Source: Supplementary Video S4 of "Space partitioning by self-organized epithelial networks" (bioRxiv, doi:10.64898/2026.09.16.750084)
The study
The authors seed HPDE cells (an immortalized human pancreatic duct epithelial line) on a gelled Matrigel layer, film them from single cells to multicellular structures, and test what the actomyosin cytoskeleton does by adding inhibitors.

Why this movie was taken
It provides single-cell data on shape and movement. The reporter cells carry a green membrane marker (Myr-mGL) and a red nuclear marker (mCherry-H2B); the images are bright-field with overlays. Red outlines are automatic cell segmentation (Cellpose). Nuclei were tracked, and crosses mark cells classified by software as motile (red) or static (blue); the meaning of other overlay colours is not certain. Six panels: top left, a close-up with green fluorescence (treatment not labelled); then Control, Blebb (blebbistatin, inhibits non-muscle myosin II), Y27632 (inhibits ROCK), ML7 (inhibits MLCK) and ML141 (inhibits Cdc42). Cells had 24 h in culture, with inhibitor where used, before imaging. Spinning-disk microscope, 10x objective, one frame every 7 min; the printed clock runs from 0 to 273 min. Scale bar lengths are not known here.

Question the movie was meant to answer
What are the shape and movement of single cells in each condition, and do they differ between conditions?

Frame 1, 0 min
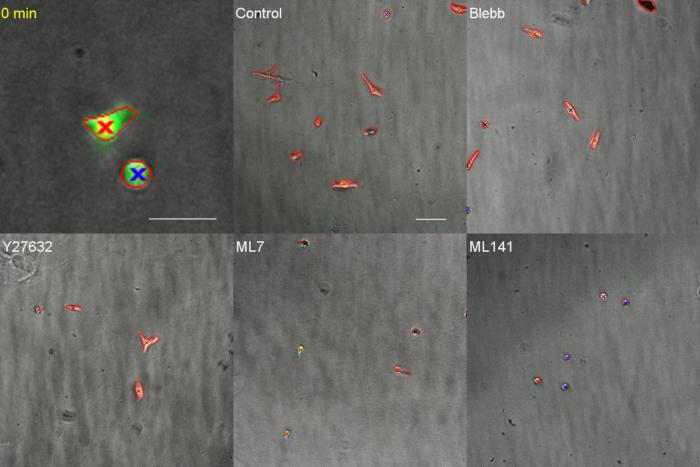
Single HPDE cells, human pancreatic duct epithelium, sit on a soft gel of Matrigel, a basement-membrane matrix rich in laminin and collagen IV that cells generally grip through integrins. In crawling cells generally, Cdc42 and related GTPases polarise actin assembly to push out protrusions, while myosin II, activated through phosphorylation promoted by ROCK and MLCK, pulls on adhesions, retracts the rear and sets cortical tension. The inhibitors target different points in this machinery: blebbistatin the motor itself, Y27632 and ML7 its upstream kinases, and ML141 Cdc42, so the movie asks which steps a lone cell needs to spread and move.

After 24 h, the cells already differ in shape. In the close-up, the membrane marker fills a polarised cell drawn out at one end, which the software calls motile, beside a round one it calls static. About half of the control cells are elongated, some with a long or forked process; a branched outline near one of them has no clear cell body and may be part of the gel. Spindle or forked cells also occur under blebbistatin and Y27632, so these treatments do not abolish elongation, although how far contractility has been lost is not shown. ML7 cells are mostly small and compact, with one elongated, and the ML141 cells are all round, several classed static, consistent with Cdc42 being needed to break symmetry, though weak adhesion or toxicity could also round them. Few cells are in each field, and movement itself cannot yet be judged.

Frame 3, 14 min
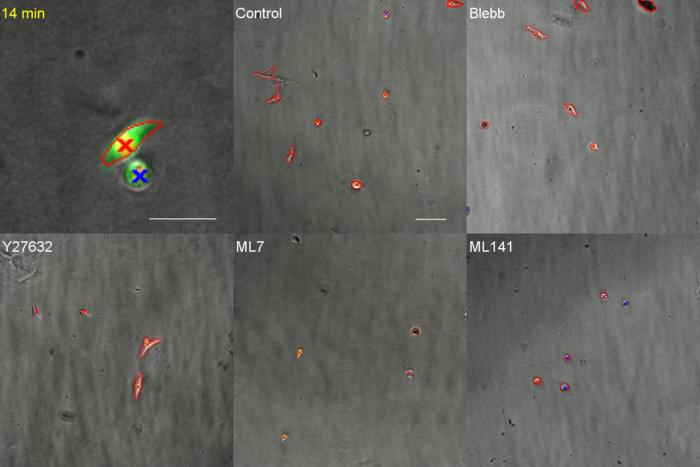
Elongation turns out to be a passing state: these cells extend and collapse within one or two 7-min frames. In control, the forked-tailed cell pulls in its long process and moves on as a compact body, while a long spindle holds its shape for 7 min and is round by 14 min. Collapse this fast suggests that adhesions let go and cortical tension or membrane recoil pulls the cell in; mitotic rounding could explain an individual case, but less easily several at once.

A blebbistatin spindle also rounds, and a Y27632 cell stretches, then shortens as it advances. Retraction therefore survives these drugs, through residual myosin activity or passive recoil. The elongated ML7 cell has rounded too, so my single-frame shape comparison overstated fixed differences. ML141 cells stay round and nearly in place.

In the close-up, the polarised cell extends its body, swings round and carries its nucleus up to its static neighbour, apparently touching it; whether they adhere is unclear.

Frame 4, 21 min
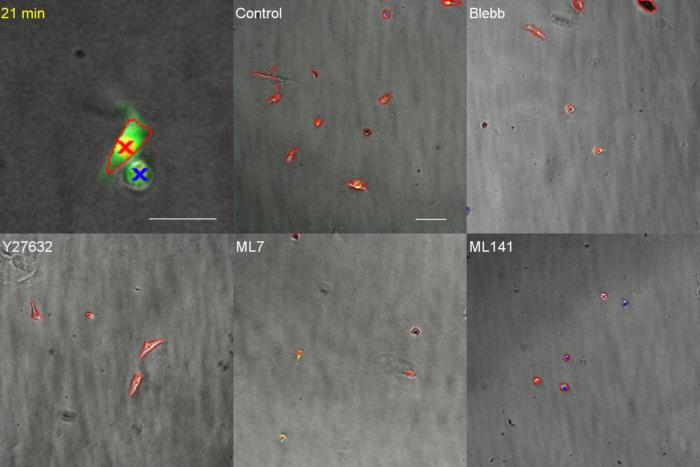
Rounding proves reversible within one frame interval: in control, a cell that was round at 14 min is drawn out at both ends by 21 min, and a small compact one spreads and lengthens. A cell completing mitosis would rarely respread as a single body this fast, so this favours cycles of adhesion loss and renewed protrusion over division, at least in these cells.

The inhibited cells also keep cycling. One ML7 cell re-elongates, so MLCK inhibition does not lock cells round; the faint blurred contour around it is more likely out-of-focus material passing above the gel than a cell process. A Y27632 cell draws out a pointed process, while the central blebbistatin spindle collapses to a sphere without leaving its place, which could be another crawling collapse or mitotic rounding. ML141 cells again neither elongate nor travel.

In the close-up, the motile cell withdraws its curved tip and sends dim Myr-mGL-labelled membrane out in a new direction, beyond the segmented outline. Its nucleus hardly moves, so the cell is probably redirecting its front before its body follows. The static neighbour remains round despite close apposition.

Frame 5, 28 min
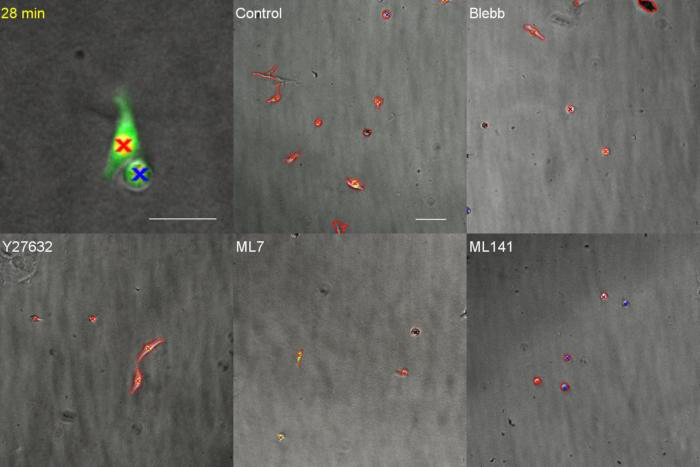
Under Y27632, the two elongated cells close the gap between them: the upper one lengthens its lower end, the lower one draws its near end to a point, and the tips now almost meet while both nuclei stay nearly in place. Reduced ROCK-driven tension probably favours such long processes, but a faint trace already spanned the gap, so they may have been linked by a thin process. Adhesion cannot be judged. A third Y27632 cell pulls its process back toward its base and becomes compact, so this cell's retraction is still fast despite ROCK inhibition.

In the close-up, the dim protrusion has become a long tapered process filled with Myr-mGL-labelled membrane. The nucleus barely advances and the rear still reaches back beside the round neighbour, so extension is running ahead of body movement, as suspected.

A blebbistatin cell shifts sideways while round, so elongation and displacement can separate. One ML7 cell lengthens slightly as another shortens; ML141 cells are unchanged.

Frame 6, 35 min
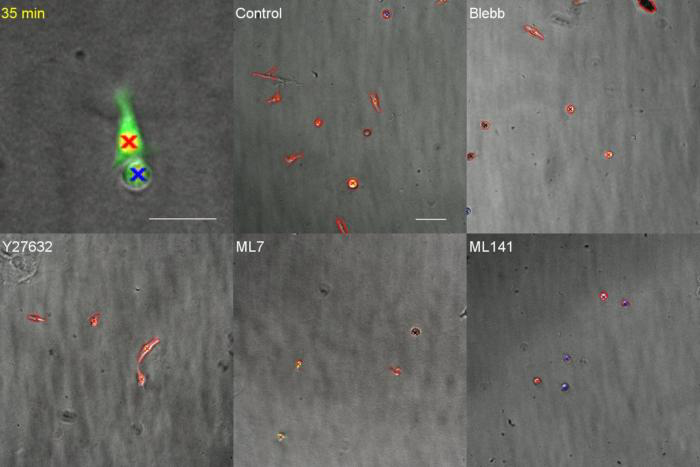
In the close-up, the motile cell now pulls up its rear: the Myr-mGL-filled tail beside the round neighbour shortens and the nucleus moves forward a little, while the leading tip stays put. A held front with a yielding rear fits front adhesions outlasting rear ones, with actomyosin contraction probably hauling the body in. A faint side extension near the neighbour may be a new protrusion, but it is too dim to be sure.

Control cells remain out of phase: one spindle collapses to a bright sphere while a compact cell stretches out, and the forked cell loses its side branch, leaving a single axis.

Under Y27632, both small compact cells lengthen again. The lower cell of the pair withdraws its far end yet keeps its narrow tip against its partner, which strengthens the case for a link, though bright-field cannot show a junction.

An ML7 cell shortens as it shifts and another moves sideways; a round blebbistatin cell again drifts slightly. ML141 cells stay round and in place.

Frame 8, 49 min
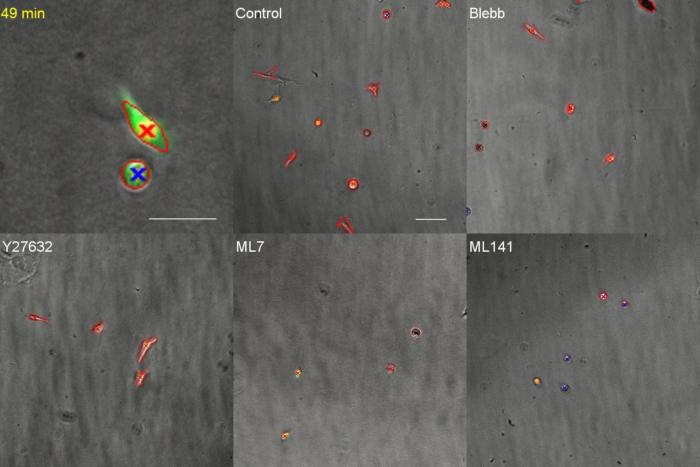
In the close-up, the motile cell breaks away from its round neighbour and repolarises: by 42 min the Myr-mGL-filled rear has let go and the nucleus has moved obliquely away, and by 49 min a new pointed end makes the cell a spindle. The new end lies on the side of the faint extension seen at 35 min, so that was probably a real protrusion. The old leading process stays anchored and may become the tail, so calling it the front was premature. The neighbour is not dragged along, arguing against a strong junction; contact-induced repulsion is possible.

The Y27632 pair stays together at 42 min, then the upper cell shortens and a gap opens, weakening the case for a lasting link.

In control, one spindle advances and becomes multi-pointed as another reorients, while several cells stay round. A blebbistatin cell travels while round and another begins spreading. ML7 cells shift slightly without elongating much; ML141 cells remain round and stationary.

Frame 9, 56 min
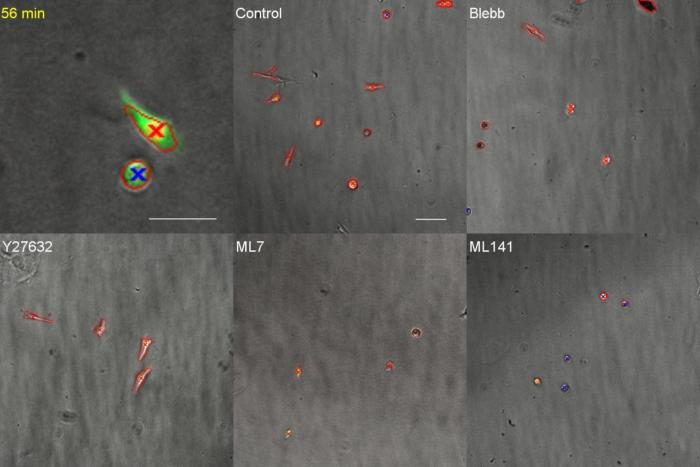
The close-up cell settles its new polarity: the end that was pointed at 49 min broadens into a blunt lobe, with dim Myr-mGL-labelled membrane beyond the outline, and the nucleus moves toward it. The old leading process narrows behind the body but keeps its tip in place, confirming that it now serves as the tail. A broad front probably reflects spreading actin assembly, while the anchored tail is stretched because its adhesions have not yet released. The round neighbour stays put.

Under Y27632, the leftmost cell lengthens and frays at one end. The upper cell of the pair loses its side branch, while the lower one extends a point back toward it, so their gap narrows again; contact looks intermittent.

In control, the multi-pointed cell resolves into a single-axis spindle. One blebbistatin cell becomes two-lobed, which could be a constriction, a large bulge or attempted division, and the cell that had begun spreading rounds up. One ML7 cell shifts slightly; ML141 cells are unchanged.

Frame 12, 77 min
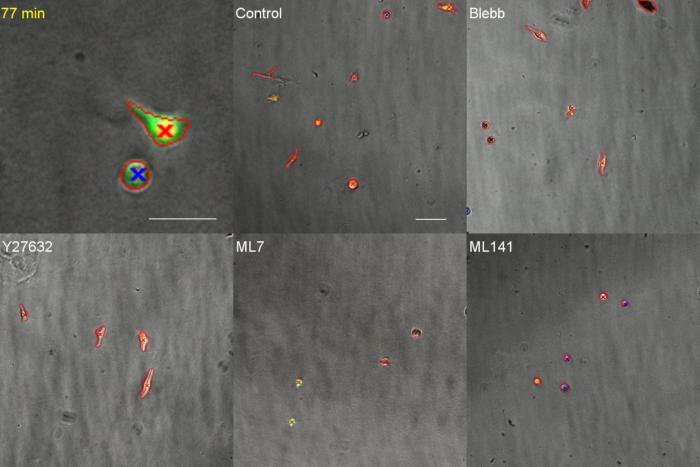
The close-up cell completes a crawling step: its front and nucleus advance while the rear process stretches to a thin tail by 70 min, then the tail's far tip pulls in and the front fans out sideways by 77 min. The delayed tail release fits rear adhesions holding until tension overcomes them, with the broad front probably preparing a turn.

The two-lobed blebbistatin cell keeps its constriction at 63 and 70 min and is two abutting bodies by 77 min. It was a single spindle that rounded in place by 21 min, so this is most likely mitotic rounding followed by a slow cleavage. Blebbistatin-type drugs can suppress furrow ingression completely in human cells (PMC5673306), so this cell probably keeps some working myosin II. A neighbour spreads into a spindle and stays extended.

A control spindle lengthens, then draws its body to one end and becomes compact, so collapse can move a cell. Another control cell, round since 14 min, looks two-lobed at 77 min; blebbing or early division are both possible. Under Y27632, the leftmost cell collapses by 70 min and re-extends along a new axis, so rounding may reset polarity. Two compact ML7 cells move steadily toward each other, perhaps by chance or by sensing gel strain. ML141 cells remain round and stationary.

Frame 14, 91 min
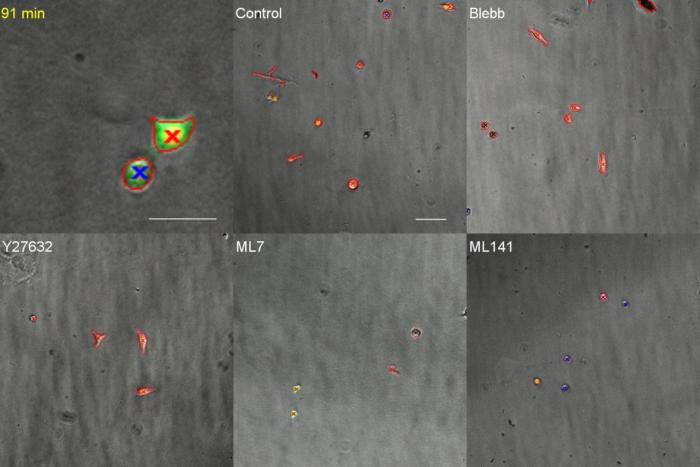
The close-up cell finishes releasing its tail: the long rear process shortens by 84 min and is nearly gone by 91 min, leaving two anchored corners with a concave edge between them, as expected when cortical tension pulls membrane inward between adhesions. A dim Myr-mGL-labelled bridge now reaches the formerly round neighbour, which becomes oval along the same axis. Renewed contact may be pulling on it, or the neighbour may be protruding itself.

The lower Y27632 cell collapses by 84 min and re-elongates nearly crosswise by 91 min, supporting the idea that rounding resets polarity; the leftmost cell rounds and stays round, while another grows three points.

The dividing blebbistatin cell finishes separating: its two bodies pull apart at 84 min and lie clear of each other by 91 min. Since both came from one spindle, they are best read as daughters, and cleavage took at least 20 min from the first constriction, slow enough to fit weakened but not abolished myosin II. The two-lobed control cell is compact and irregular at 84 min and has a faint extension at 91 min, so its fate is not settled, whereas another control cell stays a smooth sphere, as it has been since 35 min. The two ML7 cells keep converging; ML141 cells remain round and stationary.

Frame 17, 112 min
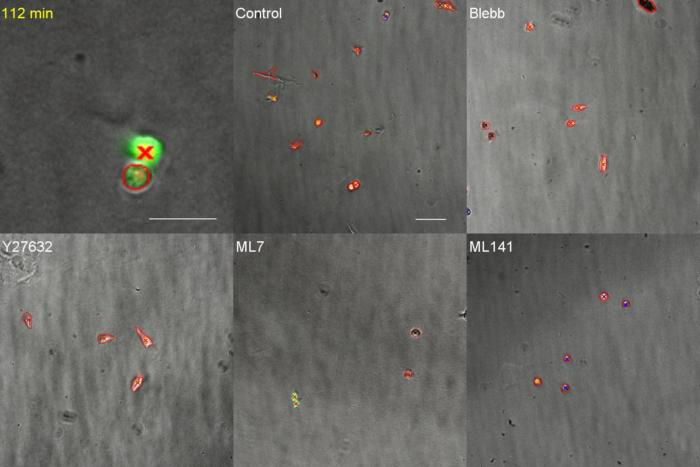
The close-up cell reverses and crawls back to its neighbour: one anchored corner becomes a tail as Myr-mGL-labelled membrane leads toward the contact, the body stretches by 105 min, and at 112 min the tail has snapped in, leaving a rounded cell against the neighbour with a dim fan still ahead. The neighbour stays put and becomes round again, so the bridge was probably the motile cell's protrusion. This return weakens the contact-repulsion idea.

A control cell divides: the former spindle that rounded up by 35 min and then held still as a sphere for almost an hour is cleaved into two smaller adjoining bodies by 98 min. A fixed, spherical hour is typical of mitosis and separates it from the 7-min collapses of crawling cells, though its chromatin cannot be resolved. The two-lobed control cell also ends as two bodies, one shifting away by 112 min, so it probably divided too.

The two ML7 cells meet by 105 min and remain together; a third stretches, advances and rounds, so crawling cycles persist with ML7. Under Y27632, the three-pointed cell resolves to one axis and the rounded leftmost cell re-extends. One blebbistatin daughter moves off and lengthens, and an upper spindle shortens as it shifts. ML141 cells remain round and stationary.

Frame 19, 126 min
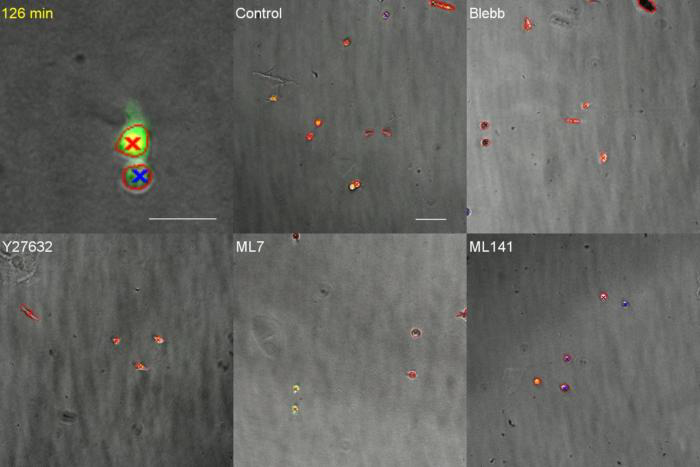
The close-up cell repolarises away from its neighbour. By 119 min dim Myr-mGL-labelled membrane spreads on the far side, and by 126 min it forms a distinct protrusion with the nucleus following, while a faint strand still reaches the contact. Its second departure fits repeated, weakly adhesive contact, and partly revives the repulsion idea.

The two ML7 cells also come apart, touching at 112 min and clearly separated by 126 min, so their meeting gave no lasting adhesion. Two neighbouring blebbistatin bodies likewise move apart, one doing most of the moving while round.

Under Y27632, three cells shorten by 119 min and stay compact; the lowest advances steadily, showing that shortening can accompany movement. The leftmost instead stretches into a spindle. Retraction is evidently robust to ROCK inhibition, though its force source is unknown.

A control cell stretches, then rounds further on. The long control "spindle" loses its outline but remains in bright-field, so it may be a gel feature rather than a cell. ML141 cells remain round and essentially stationary.

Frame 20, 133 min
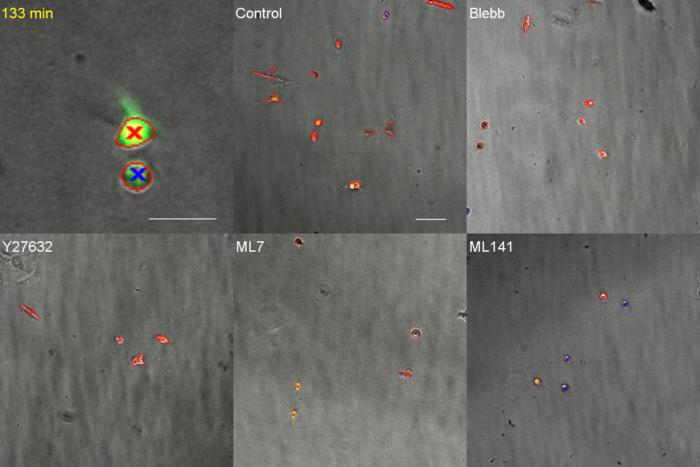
The close-up cell completes its second detachment: the strand to its neighbour is gone, a clear gap has opened, and the nucleus moves away behind a longer, oblique Myr-mGL-labelled process. Its broad rear, drawn out at two corners, fits membrane still held at the sides after the central contact let go. The neighbour rounds fully and stays put, so any tether was probably weak and released elastically.

Under blebbistatin, one of the two daughter cells shortens from a thin spindle to a compact body and a lower cell rounds. Retraction is thus still fast in this field, but the completed division there suggests that myosin II is not fully blocked, so it cannot be called myosin-independent. The two bodies near the field edge move further apart. Under Y27632, the lowest cell turns from compact to three-pointed as it advances, and the right-hand one lengthens, while the leftmost stays a spindle.

A round ML7 cell stretches and shifts sideways, and the formerly touching pair separates further. In control, a compact cell spreads into several points; the doubtful "spindle" regains only a partial outline, leaving its identity unresolved. ML141 cells remain round and in place.

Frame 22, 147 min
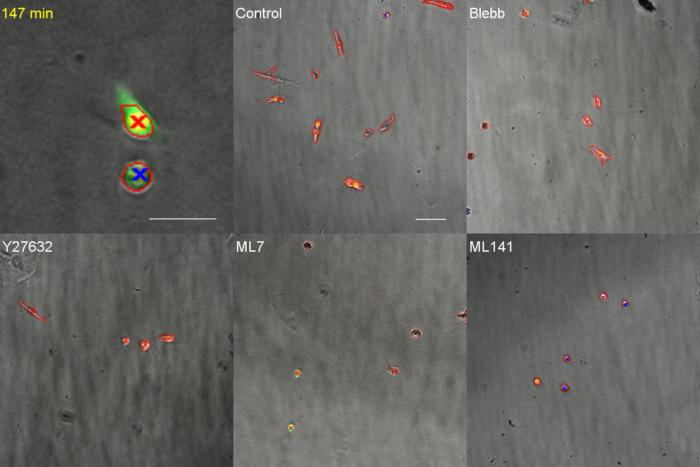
The close-up cell hauls its body up along its leading process: by 140 min both rear corners have drawn in and the back is round, while the process tip stays almost fixed and the nucleus keeps moving away from the neighbour. By 147 min the cell is a teardrop on one oblique axis, presumably as contraction pulls against front adhesions. A faint Myr-mGL-labelled trace appears at its rear side only after that rounding, so it is probably new membrane pushed out rather than leftover tail.

The separated ML7 cells move steadily apart while compact, in opposite directions, so stage drift cannot explain it; a third drifts while round and the stretched one shortens as it advances. Persistent movement evidently does not need elongation.

In control, a compact cell becomes a long spindle. A crawling cell now lies against a round cell that has not moved since 0 min, the daughters of the earlier division stay together and flatten, and the formerly forked cell has become two adjoining bodies, by division or because a hidden neighbour has emerged. Under blebbistatin, the lower compact cell re-extends with a forked end as the upper spindle rounds, and one round body keeps travelling. The advancing three-pointed Y27632 cell becomes compact without stopping, while the leftmost lengthens. ML141 cells remain round and in place.

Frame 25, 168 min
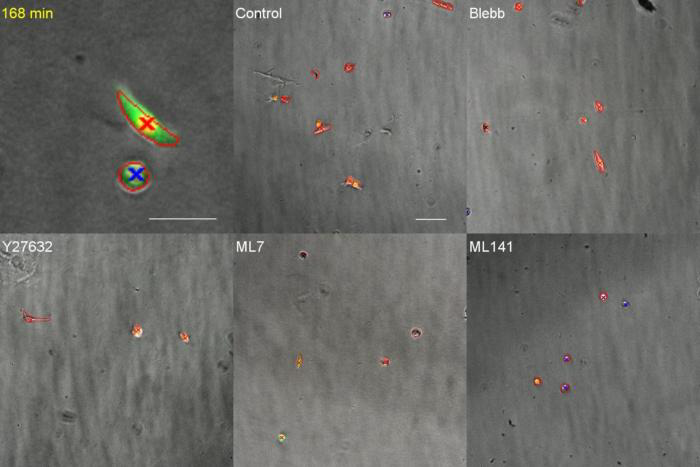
The close-up cell splits its polarity. By 154 min a Myr-mGL-filled process grows out of the rear, where the faint trace had appeared, while the old leading tip stays anchored, and by 168 min the cell is a crescent with its nucleus shifted toward the new end. The two ends presumably compete for actin assembly, and nuclear movement suggests the newer one is winning.

Under Y27632, the middle and right-hand cells stretch toward each other by 154 min, nearly touching. By 161 min both have shortened and moved apart, the middle one landing against its left neighbour, where the two form one compact body by 168 min. A thin link letting go would explain this recoil, but independent retraction is possible.

A control spindle lengthens, then collapses toward one end; the doubtful "spindle" stays unchanged, so it is probably not a living motile cell. The forked blebbistatin cell resolves to one axis, and a round body near the field edge that has not moved since 0 min loses its round outline at 168 min. The ML7 pair keeps separating, and one cell elongates. ML141 cells remain round and in place.

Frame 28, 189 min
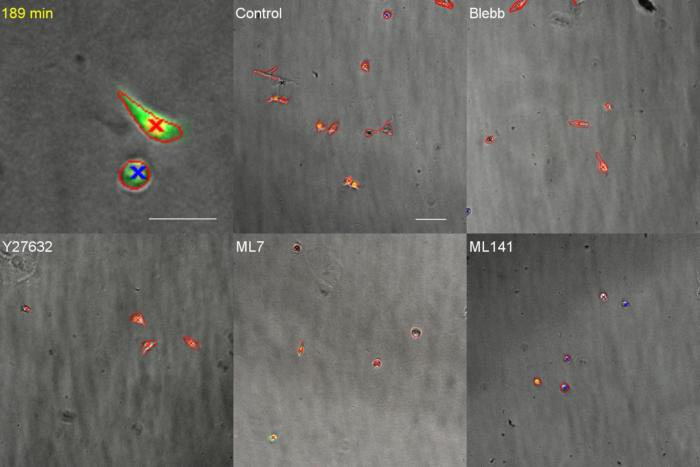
The close-up cell resolves its split polarity in favour of the newer end. That end broadens into a blunt lobe by 182 min and the nucleus moves toward it, while the old tip keeps its place and narrows into a tail, making a teardrop by 189 min. Probably actin assembly is now concentrated in the lobe and contraction draws the body forward, with the tail's adhesion still holding.

Under Y27632, the merged pair stretches by 175 min, separates by 182 min, and both cells then spread into pointed shapes. Because two cells had come together, this is more likely parting after brief contact than division. The leftmost spindle collapses by 182 min toward one end.

A control cell stretches into a spindle, then shortens further along. Under blebbistatin, a small round cell elongates as the one above it becomes compact. The elongated ML7 cell rounds while advancing, then lengthens again; other ML7 cells shift while compact, although one stays fixed, arguing against stage drift. ML141 cells remain round and in place.

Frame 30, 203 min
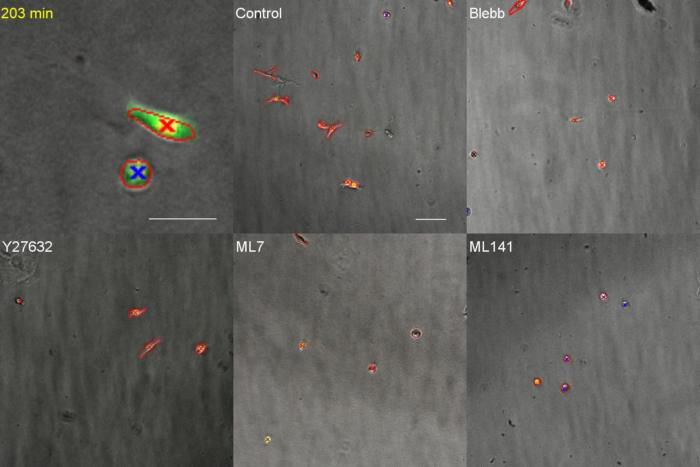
The close-up cell now crawls smoothly instead of in stretch-and-snap steps: its blunt front, nucleus and tail all advance together, so its length hardly changes. The tail tip, fixed until 189 min, slips forward gradually, with dim Myr-mGL-labelled membrane along its trailing edge. Rear adhesions are probably releasing about as fast as the front forms new ones. The round neighbour stays put.

Under Y27632, the right-hand cell collapses to a bright sphere by 196 min and bears short points again by 203 min, slightly displaced. The two cells that parted keep separating, the lower as a lengthening spindle. A blebbistatin spindle also rounds within 7 min, while a compact cell travels steadily.

In control, a cell that had stayed round and fixed since 0 min now spreads: beside the crawler that reached it, it lengthens by 196 min, and the two form a forked outline. The static state is therefore reversible, perhaps prompted by contact, though one case cannot show it. Another control pair loses its thin link and draws apart. An ML7 cell elongates at the field edge as another shortens; one stays fixed. ML141 cells remain round and in place.

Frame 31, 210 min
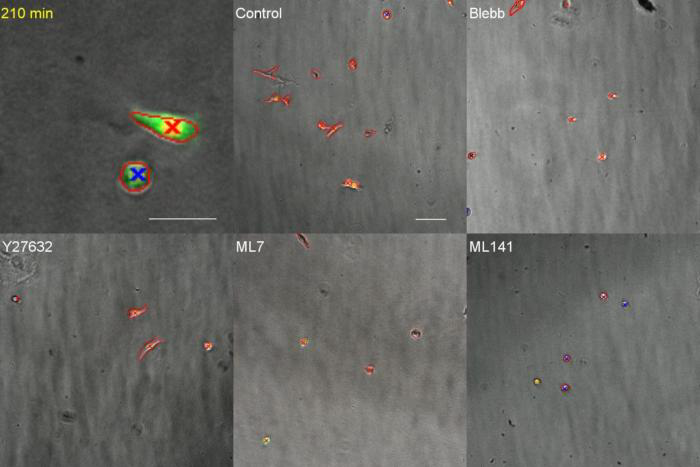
The close-up cell keeps crawling away from its neighbour at nearly constant length, shifting its bulk toward the front. The nucleus and blunt front advance, the tail tip slips forward only slightly, and the rear tapers as the dim Myr-mGL-labelled membrane along its trailing edge shrinks. This teardrop fits a broad front of new adhesion and actin assembly, with the rear drawn in gradually, probably by contraction; with a single front it has not stalled as it did when two ends competed.

Under Y27632, the right-hand cell loses its points and rounds, yet shifts further, and the lower spindle bends into an arc while its upper neighbour holds its shape. Under blebbistatin, a short spindle rounds nearly in place, whereas the compact cell below travels a clear distance without elongating, so cells can move in a round form there, although the earlier division leaves open how far myosin II is inhibited.

A compact control cell moves and enlarges, and the forked control outline persists. ML7 cells shift only slightly; ML141 cells remain round and in place.

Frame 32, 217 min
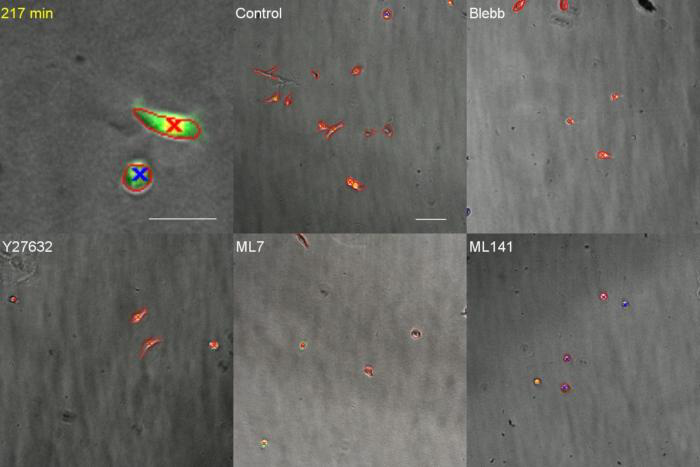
The close-up cell pauses its smooth crawl: its nucleus barely advances while the body thins from a teardrop into a more even, slightly bowed spindle. Dim Myr-mGL-labelled membrane now extends sideways from both the tail tip and the front corner, on the side away from the round neighbour, with a concave edge between them. Both ends are probably protruding again, as before the earlier split in polarity, so a turn or a contest between ends may follow; one frame cannot decide. The neighbour stays round.

Under Y27632, the right-hand cell keeps travelling while round, so it too can move without elongating. The arc-shaped cell shortens and broadens with points as the upper cell swings to a steeper axis, and the gap between them narrows again.

In control, one combined outline separates into two bodies, suggesting loose contact or earlier merged segmentation, and a compact cell advances. A round blebbistatin cell stretches to a point with little displacement. ML7 cells shift slightly; ML141 cells remain round and in place.

